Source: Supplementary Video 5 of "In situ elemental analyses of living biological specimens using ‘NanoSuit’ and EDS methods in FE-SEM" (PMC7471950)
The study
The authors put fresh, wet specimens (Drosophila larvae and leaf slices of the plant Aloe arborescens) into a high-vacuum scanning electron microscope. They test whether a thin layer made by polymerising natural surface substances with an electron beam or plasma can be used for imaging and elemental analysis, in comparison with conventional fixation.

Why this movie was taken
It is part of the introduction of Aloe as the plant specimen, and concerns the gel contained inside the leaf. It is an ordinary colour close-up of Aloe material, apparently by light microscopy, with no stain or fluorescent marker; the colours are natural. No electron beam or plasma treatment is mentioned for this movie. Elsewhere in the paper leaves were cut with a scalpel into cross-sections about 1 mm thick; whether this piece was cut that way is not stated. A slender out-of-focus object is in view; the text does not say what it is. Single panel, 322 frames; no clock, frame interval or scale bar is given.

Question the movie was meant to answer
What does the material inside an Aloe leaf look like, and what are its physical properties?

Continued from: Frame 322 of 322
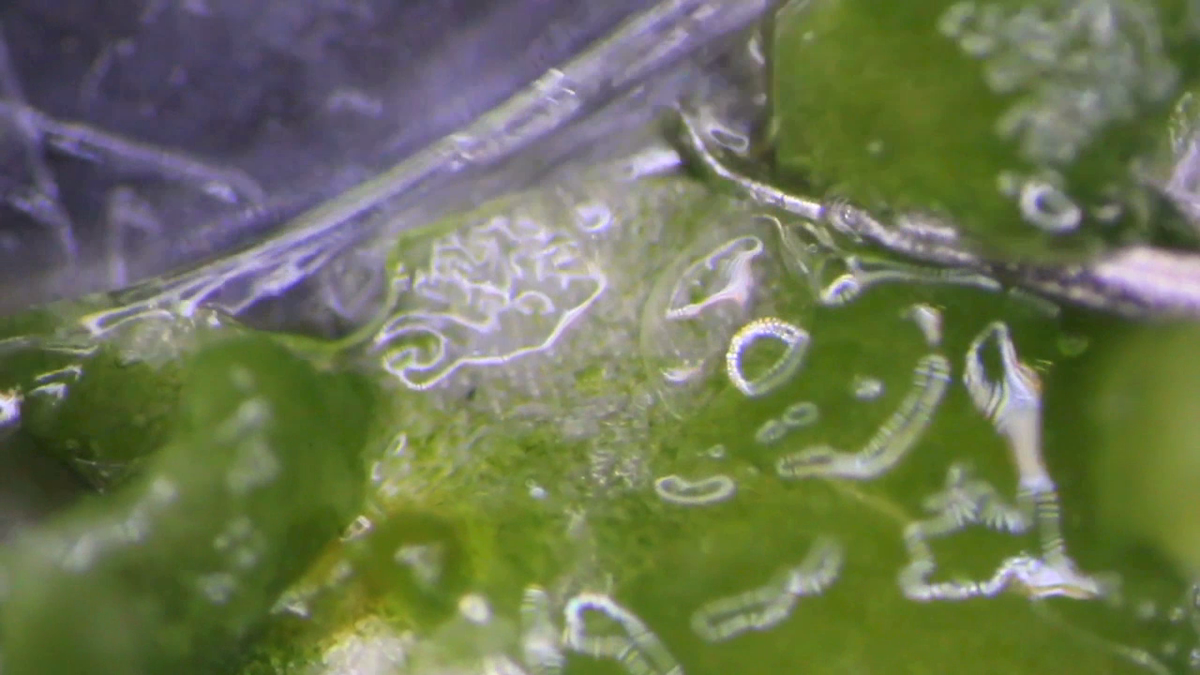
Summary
An Aloe leaf stores water in large, colourless cells beneath its photosynthetic layer. In Aloe vera these cells are rich in acetylated mannans [PMC9015807], whose long hydrated chains bind water and thicken the gel released on cutting; the chemistry was not tested here. Clear material coats and joins pieces of green tissue as they are moved, probably by hand-held tools: a slender probe that stays put after about frame 60, and a dark, tapered tool beside the far-side flap (166–173, 245–250).

The gel surface yielded as the probe withdrew (frames 42–58), then sheared between the separating pieces (75–84). It spanned open gaps as a streaked sheet (106–147) and creased in the cleft (173–179), where one band rounded within about three frames (by 182). The sheet shortened as the flap returned (229), and a tool probably wrinkled the junction film (246–251), which partly smoothed by 272. After gathering again (287), the sheet ended as a long, taut band fanning into strands (322). Viscous flow, surface tension and entangled mannans probably acted together, perhaps with torn cell walls. Most strain stayed near the junction; the near lobe changed more slowly and was briefly disturbed when the flap swung away (305–310).

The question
The movie answers partly. Material inside the leaf looks clear and glossy beside pale storage tissue and green photosynthetic tissue (84, 173). It is cohesive and clinging: it bridges separated pieces as a sheet or band (106–147, 322) and keeps a web between a lobe and the probe (173, 287). Small patches smooth within a few frames, but the broad folds made around 251 had only partly opened by 272. These are not the properties of a watery sap. The authors' caption calls the substance sticky and water-soluble; the movie supports stickiness, but no water is visibly added, so solubility is not tested here. Elasticity is not shown, because no free end was released. Without time, force or scale, viscosity cannot be measured, and pure gel cannot be separated from gel carrying cell walls.

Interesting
1. A discoloured spot persists where green tissue meets storage tissue (84, 173, 246). It could be aloin-bearing latex, since Aloe vascular bundles lie near this boundary, or oxidised wound tissue. Low confidence; test with sections, mass spectrometry of the spot, and fresh cuts with or without antioxidant.

2. Reflections on the near lobe creep gradually from 84 to 322, while the junction film is rebuilt in almost every interval. At 305–308 they jump and then largely return by 314, together with a small shift of the tissue beneath. A thin, slowly levelling gel coat on a lobe that tilts would fit; a smooth cuticle on tilting tissue could mimic it. High confidence in the changes, low in their cause; test with a lipid stain, a mucilage stain and a fixed lobe under a moving flap.

3. The junction film forms fine, winding ridges (251, 322), the sheet carries parallel strands, and straight, pale spikes line some tissue margins (138, 285). Torn walls could reinforce the gel, drying could give it a thin skin, and the spikes could be drawn gel, wall fragments or stray fibres. Moderate confidence in the wrinkling, low in any cause; compare filtered with whole gel, humid with dry air, and mannanase with cellulase treatment, using a cellulose stain and timed stretch-and-release.

